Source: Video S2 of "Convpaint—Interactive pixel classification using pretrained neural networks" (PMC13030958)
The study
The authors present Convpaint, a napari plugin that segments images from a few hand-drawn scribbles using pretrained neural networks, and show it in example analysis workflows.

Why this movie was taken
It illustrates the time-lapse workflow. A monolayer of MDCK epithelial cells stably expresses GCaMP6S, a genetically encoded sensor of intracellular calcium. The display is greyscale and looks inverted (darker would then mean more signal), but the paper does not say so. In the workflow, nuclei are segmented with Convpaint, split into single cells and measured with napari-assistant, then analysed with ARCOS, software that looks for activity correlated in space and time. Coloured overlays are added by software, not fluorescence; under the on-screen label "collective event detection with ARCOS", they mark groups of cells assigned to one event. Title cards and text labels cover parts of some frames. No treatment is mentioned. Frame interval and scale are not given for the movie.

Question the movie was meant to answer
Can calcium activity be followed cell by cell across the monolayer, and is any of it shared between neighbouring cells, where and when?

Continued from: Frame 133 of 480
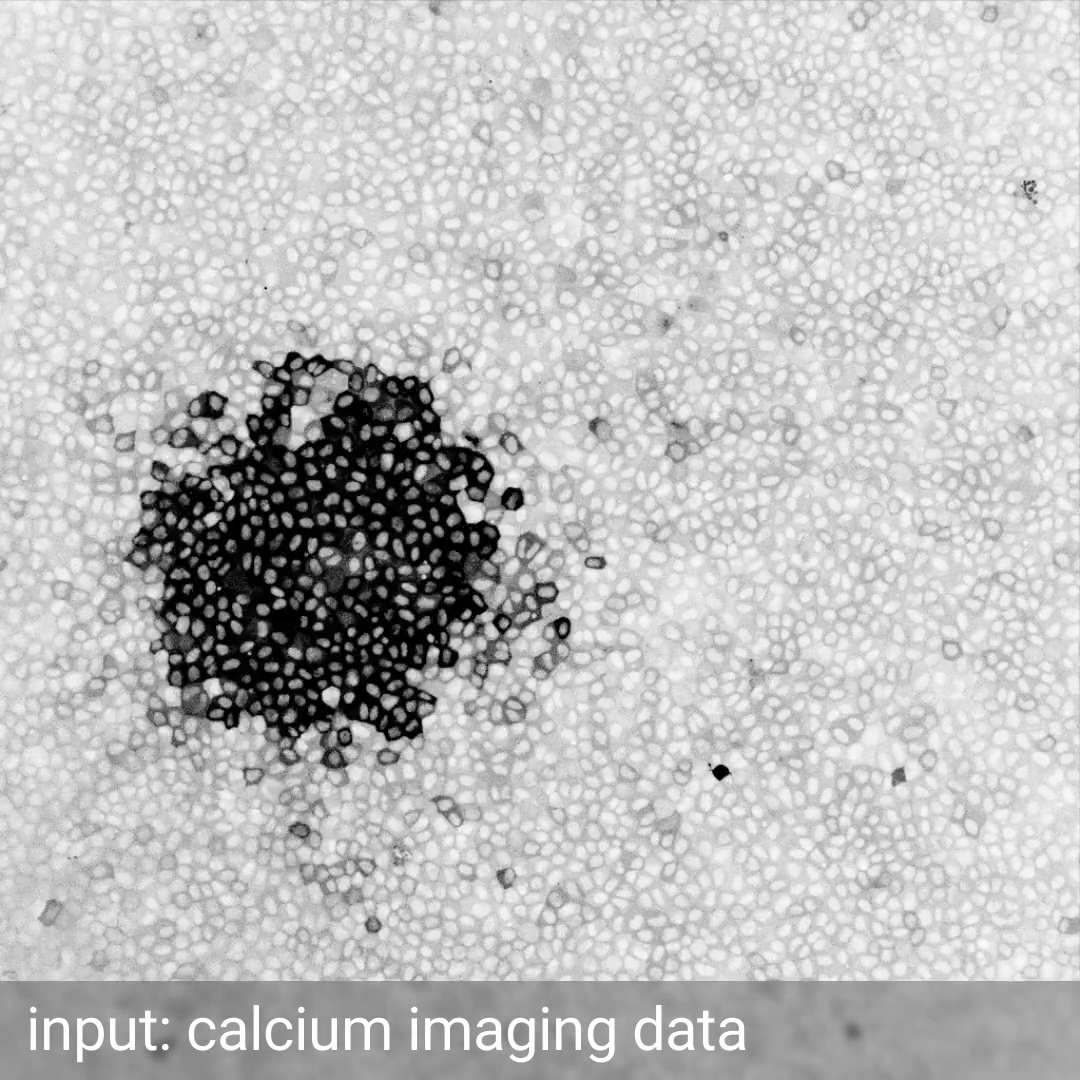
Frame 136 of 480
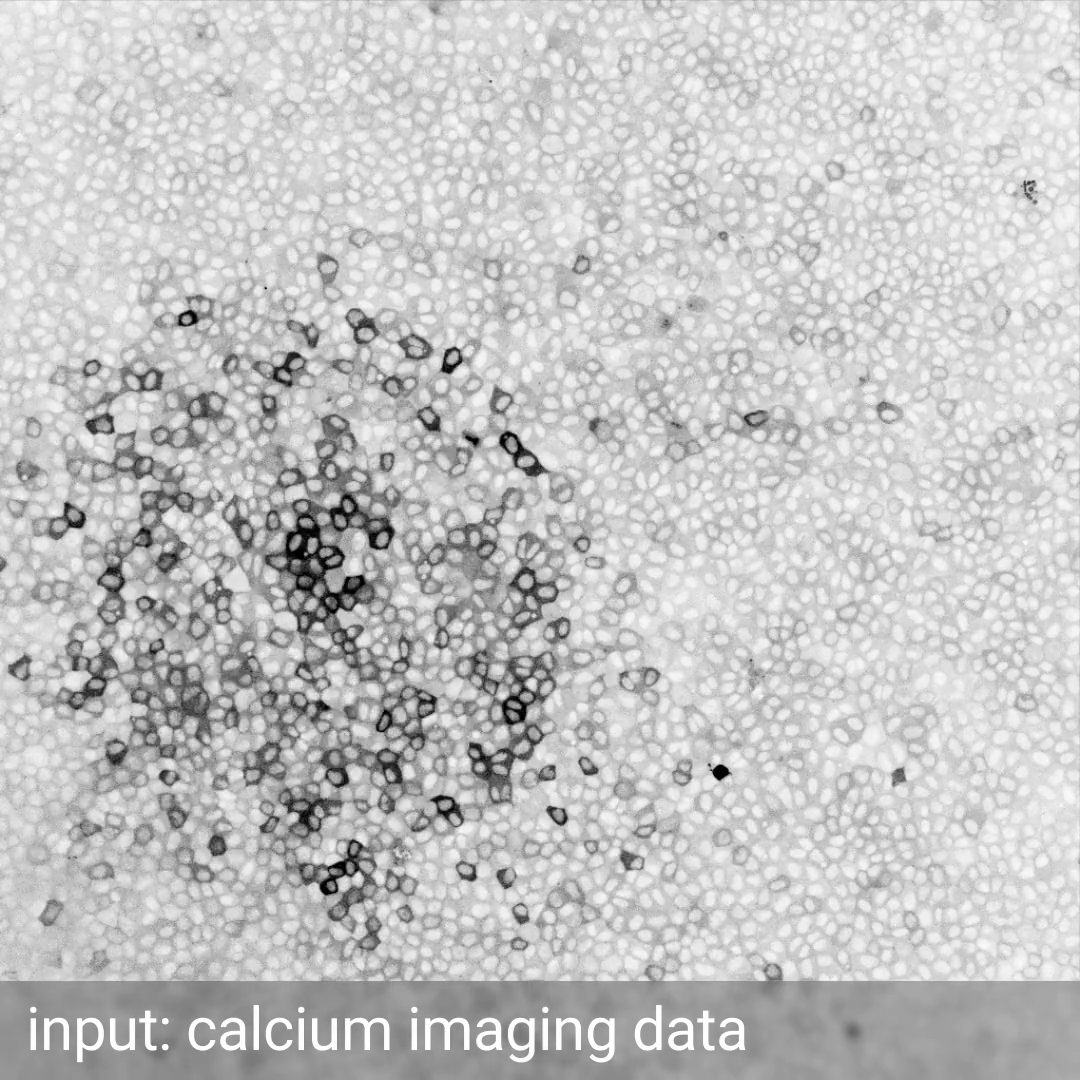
The wave is dissolving from the inside while its front weakens into scattered cells. Cells between the origin and rim lose GCaMP6S signal first, leaving a raised ring and a central cluster; the ring then breaks into separate cells, and the zone around the core is falling toward baseline. These cells responded early and are probably pumping calcium out or back into the ER.

A couple of dozen cells around the origin remain strongly raised. The originating pair itself dims partway, then darkens again while cells farther out are resetting, so the source is firing a second time. This fits the slow central recovery under the overlay: renewed release or entry at the source probably keeps its neighbours raised.

The front still advances, most clearly on the lower side, but recruits only single cells and small groups among quiet neighbours. A dilute signal reaching cells of differing sensitivity would do this. Large, pale cells near the core were darker at the peak, so they responded and reset while close neighbours stayed high: recovery partly depends on each cell.

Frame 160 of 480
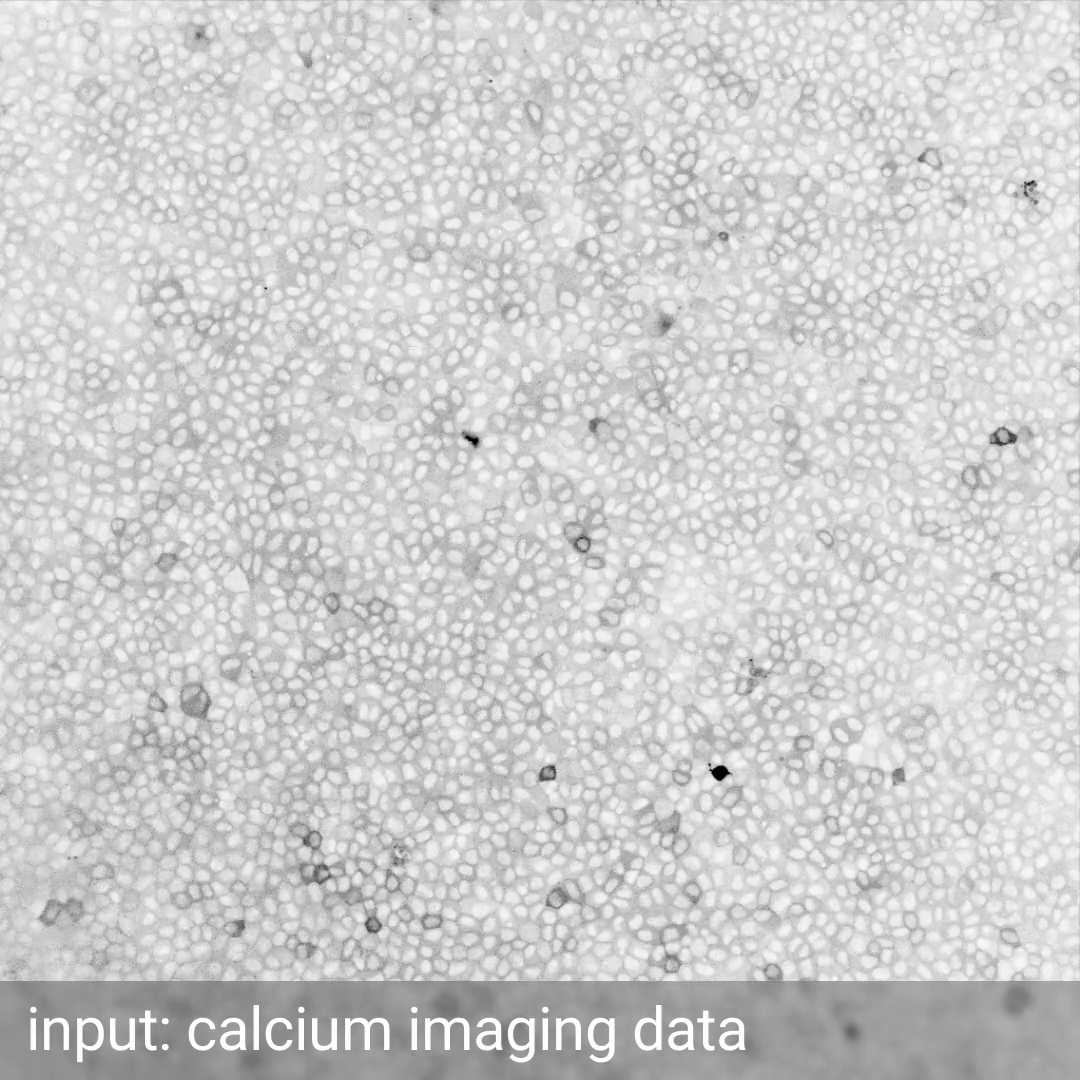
The sheet clears the rest of its wave in two phases: the ring of responders drops to near baseline almost at once, while the core takes several times longer. At the lower edge the front makes a last advance, with a loose group of cells and one very strong new cell beyond it, then dies out there too.

The core's slow recovery includes renewed firing. The originating pair reaches a second peak early in the interval, almost as strong as its first, and fades last with its neighbours. After the core has dimmed, a few cells on its lower flank, some near baseline, raise GCaMP6S again and then reset. Residual IP3 or partly refilled ER stores could drive this, though chance spiking is possible.

The pair keeps its two nuclei, and the origin shows no compact dark cell or obvious gap. A diffuse dark spot that lay against the pair before the wave is gone, however. It may have been a cell or debris above the layer that left, or a cell whose signal fell, so loss of a cell here is neither shown nor excluded.

Beside the persistent dark body in the lower half, about ten cells fire together and reset. Far from the wave, one newly raised cell stays strong for much of the interval without igniting a broad response. Elsewhere activity is scattered and weak.

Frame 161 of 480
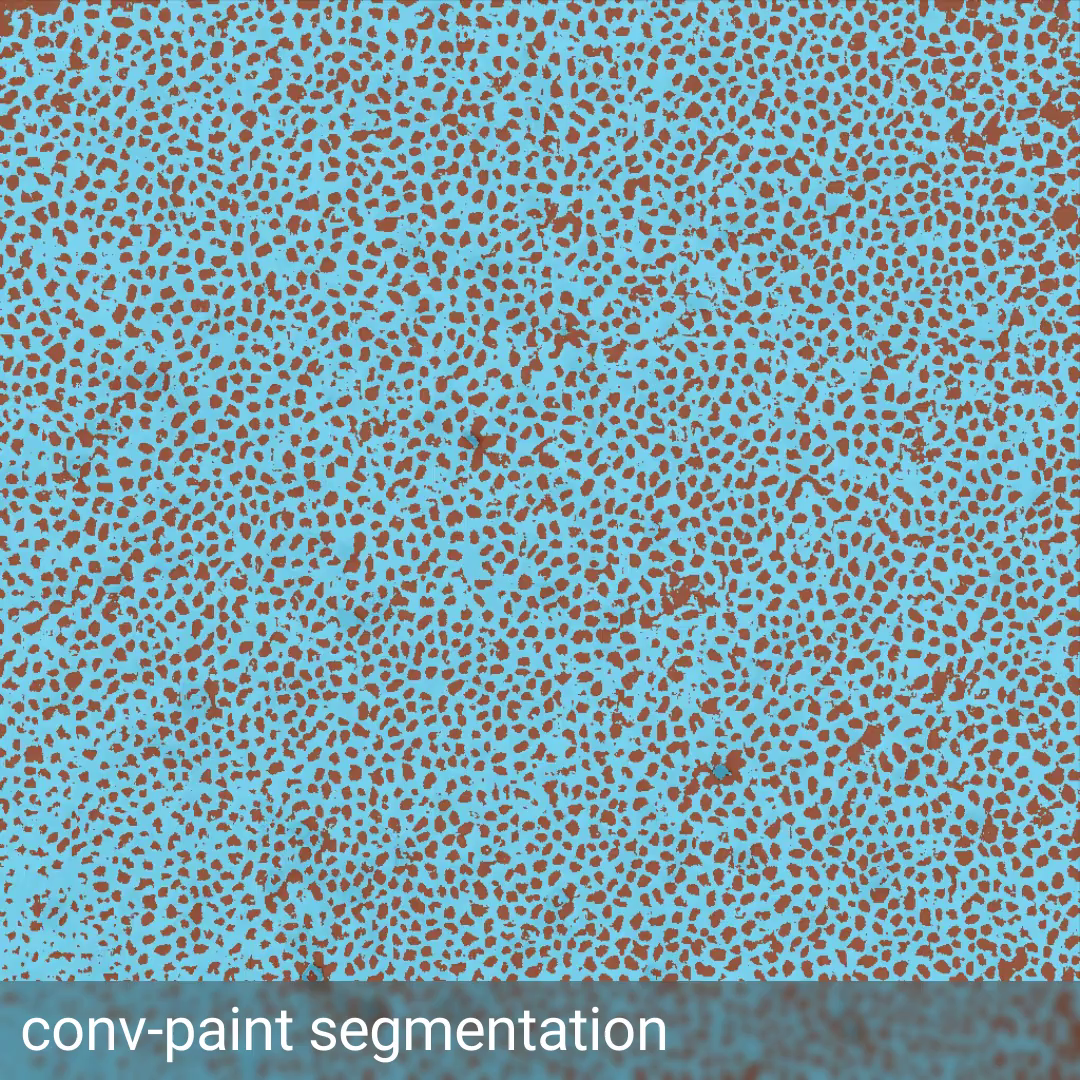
The movie cuts from raw data to the Convpaint nuclear mask, so this is not a step of calcium dynamics. A dark cell at the lower border, near baseline in the last frame, resembles the one at the start of the raw clip, so the recording has probably restarted.

The mask works because GCaMP6S stays mostly in the cytoplasm, leaving each nucleus as a paler oval. Thousands of separate, closely spaced nuclei mark an unbroken sheet, and splitting them gives each cell an identity for following its calcium.

That contrast depends on the sensor and calcium themselves. Where rims are faint, as in the lower-left corner, nuclei break into fragments; in some pale patches several neighbours fuse. These cells probably carry little sensor or rest at low calcium, so their responses could be missed or wrongly shared. The compact dark body in the lower half is left out of the nuclear class; lacking a pale nucleus, it still fits a dead cell or debris.

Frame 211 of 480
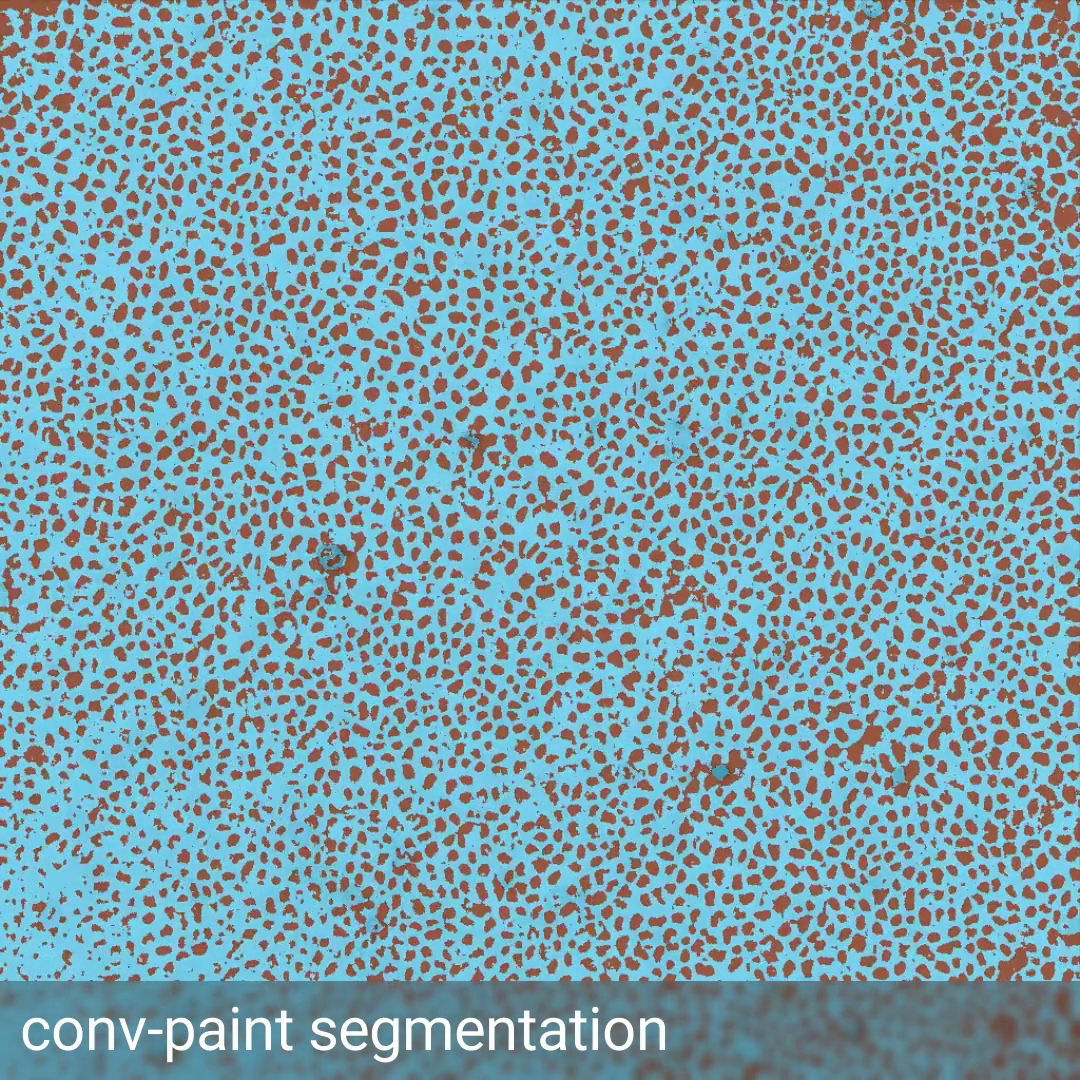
The sheet repeats the sequence seen in the raw data: a round calcium wave fires and clears, a second, smaller round wave follows elsewhere and fades to a few central cells, and two adjoining cells now rise strongly. This match confirms that the recording has restarted, and places this moment just before the large wave seen earlier from that pair.

The mask adds evidence about cell survival. Inside each wave most responders keep separate nuclei, while nuclei run together along the rim, where high- and low-calcium cells meet, and separate again in nearly the same places once calcium falls. The cells therefore stay in the sheet; pale cells beside dark ones are probably mistaken for nucleus.

The compact cell left near the first wave's middle has no nucleus in the mask, before or after the wave, and its body is still visible now. That fits a cell already shrunken or dying before it fired, although strong cytoplasmic signal could also hide a nucleus. Nuclei also fragment and reform in the lower-left corner, probably from weak sensor contrast rather than cell loss.

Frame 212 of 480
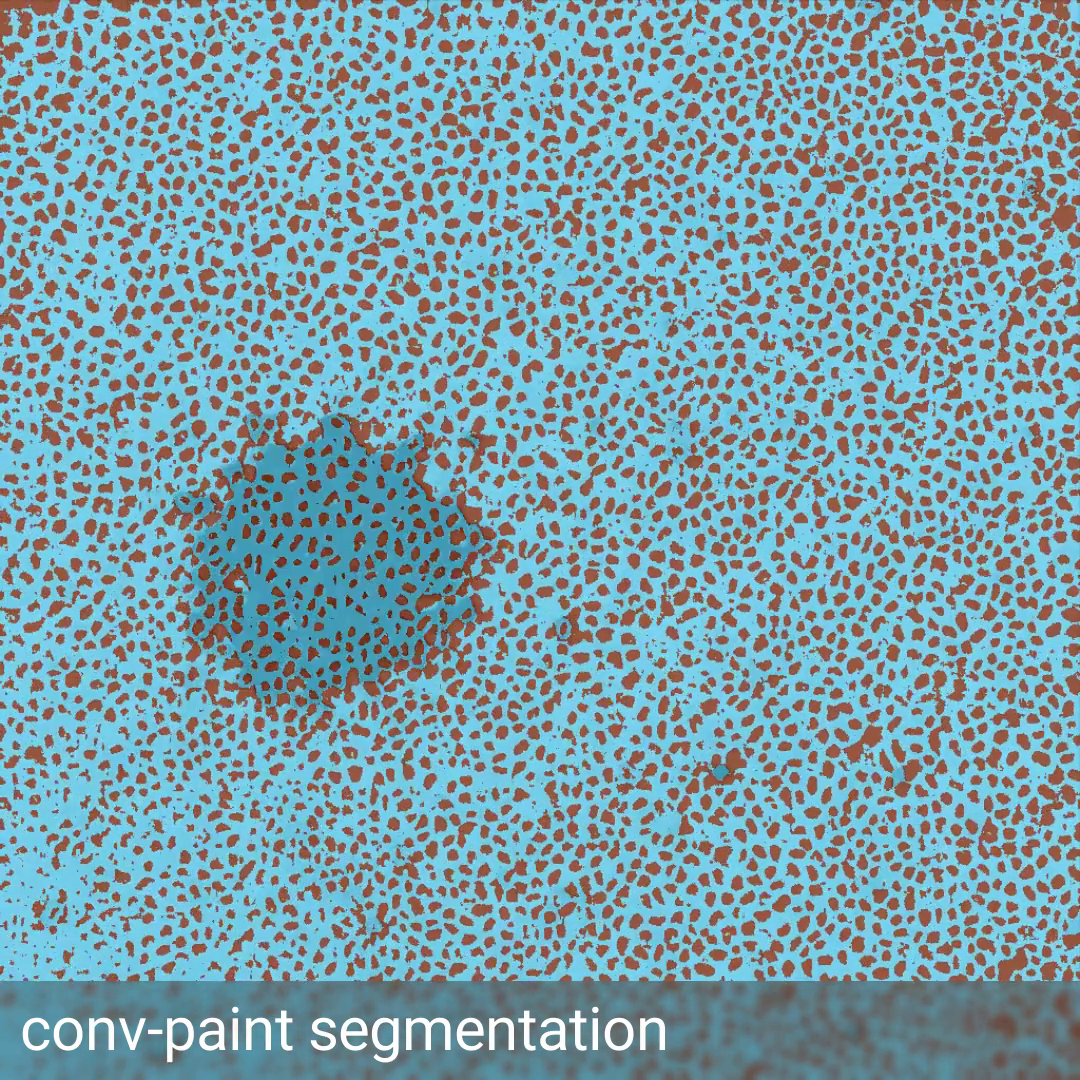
The monolayer launches its large calcium wave from the adjoining pair, as the raw recording predicted. Within one step GCaMP6S rises in about two hundred cells, reaching roughly seven or eight cells out on all sides. A messenger spreading from the pair, as IP3 or ATP would, fits this shape, but the onset is too fast to show the order of recruitment within this patch. One pale island inside it probably includes the late responder noted earlier.

Most responders inside the patch keep separate nuclei, as in the smaller waves. Nuclei merge along much of the rim, where high- and low-calcium cells meet. The merged region beside the pair now resolves into separate nuclei as its cells join in. Quiet cells beside active ones are therefore probably mistaken for nucleus, making calcium readings least reliable at the front, where recruitment is decided. No cell loss is evident at the origin.

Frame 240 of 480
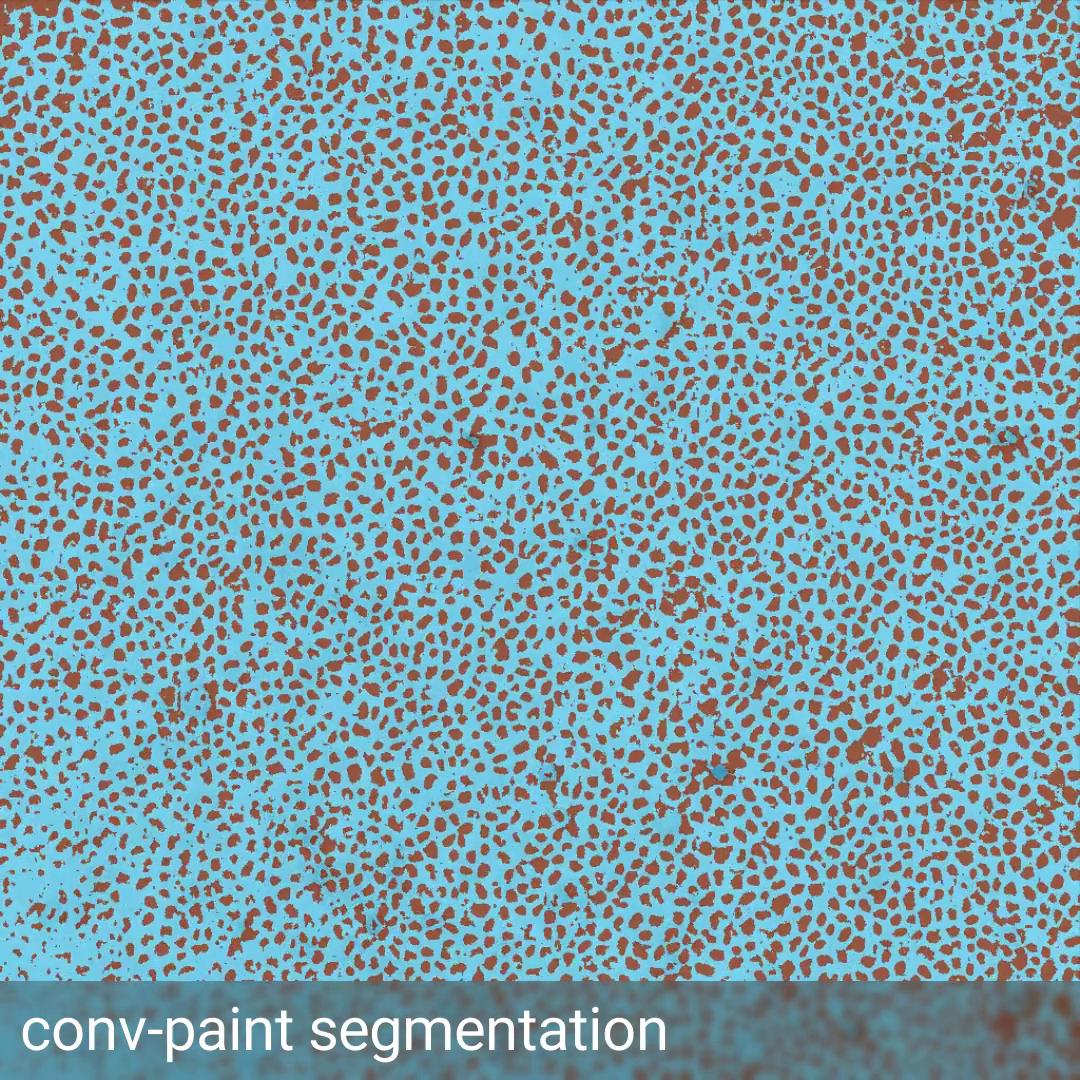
The monolayer clears the large wave and returns to rest with its nuclei still in place. The front first widens into a broken ring reaching the lower part of the sheet. That ring then fades quickly, while cells around the origin lose their GCaMP6S signal over several more steps, the same two-phase recovery as in the raw data. A faint rise on the lower flank of the core fits the renewed firing noted there, but is harder to judge under the mask.

False merging of nuclei moves with the wave: it leaves the first rim, appears in the ring and around the core where raised and resting cells mix, then largely resolves. Separate nuclei now fill the origin with no obvious gap, so widespread cell loss is unlikely, although loss of one cell could be missed.

The dark body at the wave's upper flank, one of the two present throughout, stands out again unchanged as the cells around it reset; the wave passed over it without altering it. One cell well outside the core rises briefly without starting a broad wave.

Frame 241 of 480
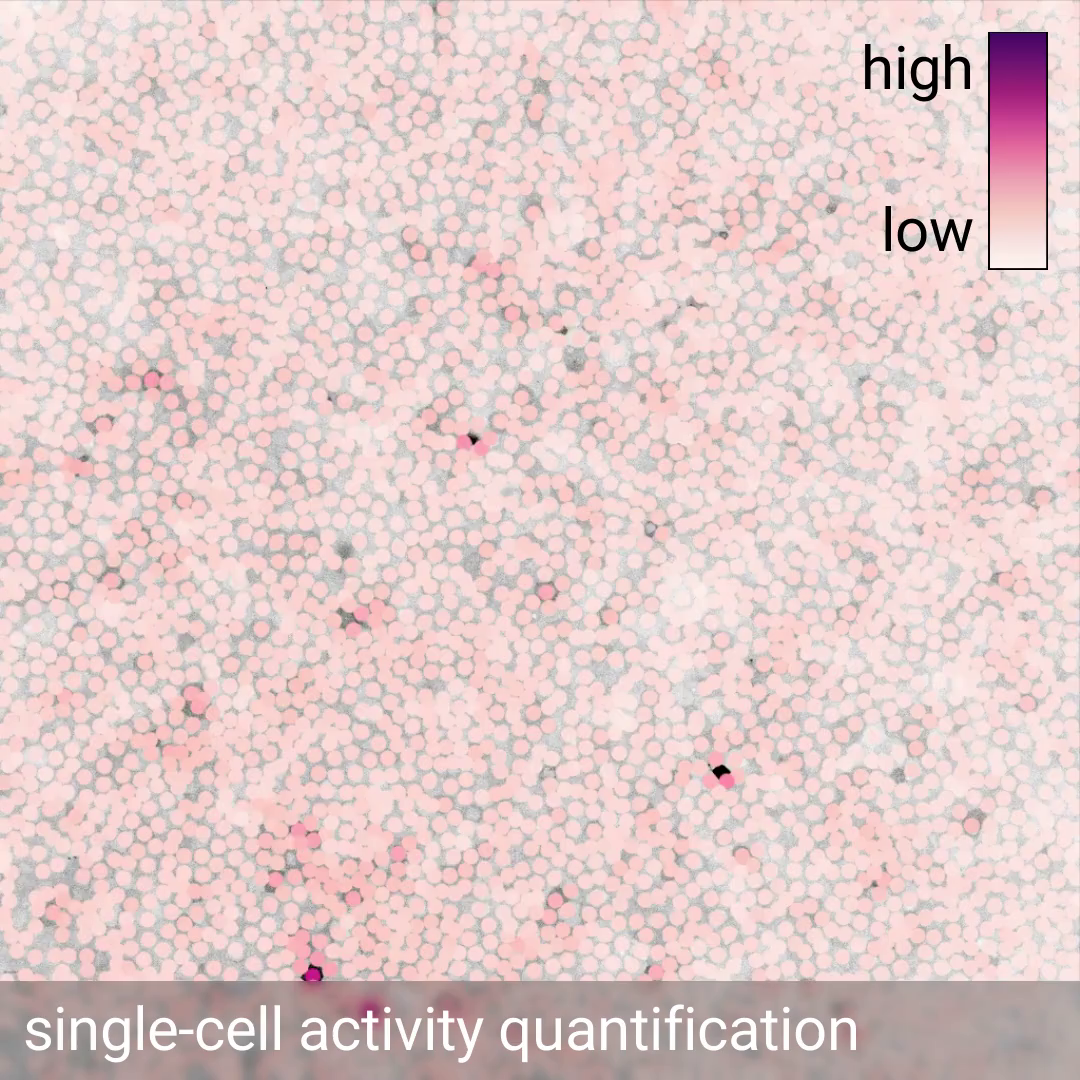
The sheet is back at the quiet start of the recording, now shown as a measured activity value for each cell, so the change is a cut rather than calcium falling. Nearly every cell scores low, as expected when pumps hold resting calcium down.

The strong cell at the lower border stands out, and a few cells touching it score moderately, with a looser scatter of raised cells farther up. A second high value lies nearby under the label. This could be a weak local response, through coupling or a shared stimulus, but one moment cannot show spread.

Cells beside the two persistent dark bodies also score above their surroundings. Because those bodies never change, their signal has probably spilled into the neighbours' measurements. A few grey cells and part of the lower-left corner have no marker, so their calcium is not sampled here. Pale patches score lowest, which may reflect little sensor rather than low calcium.

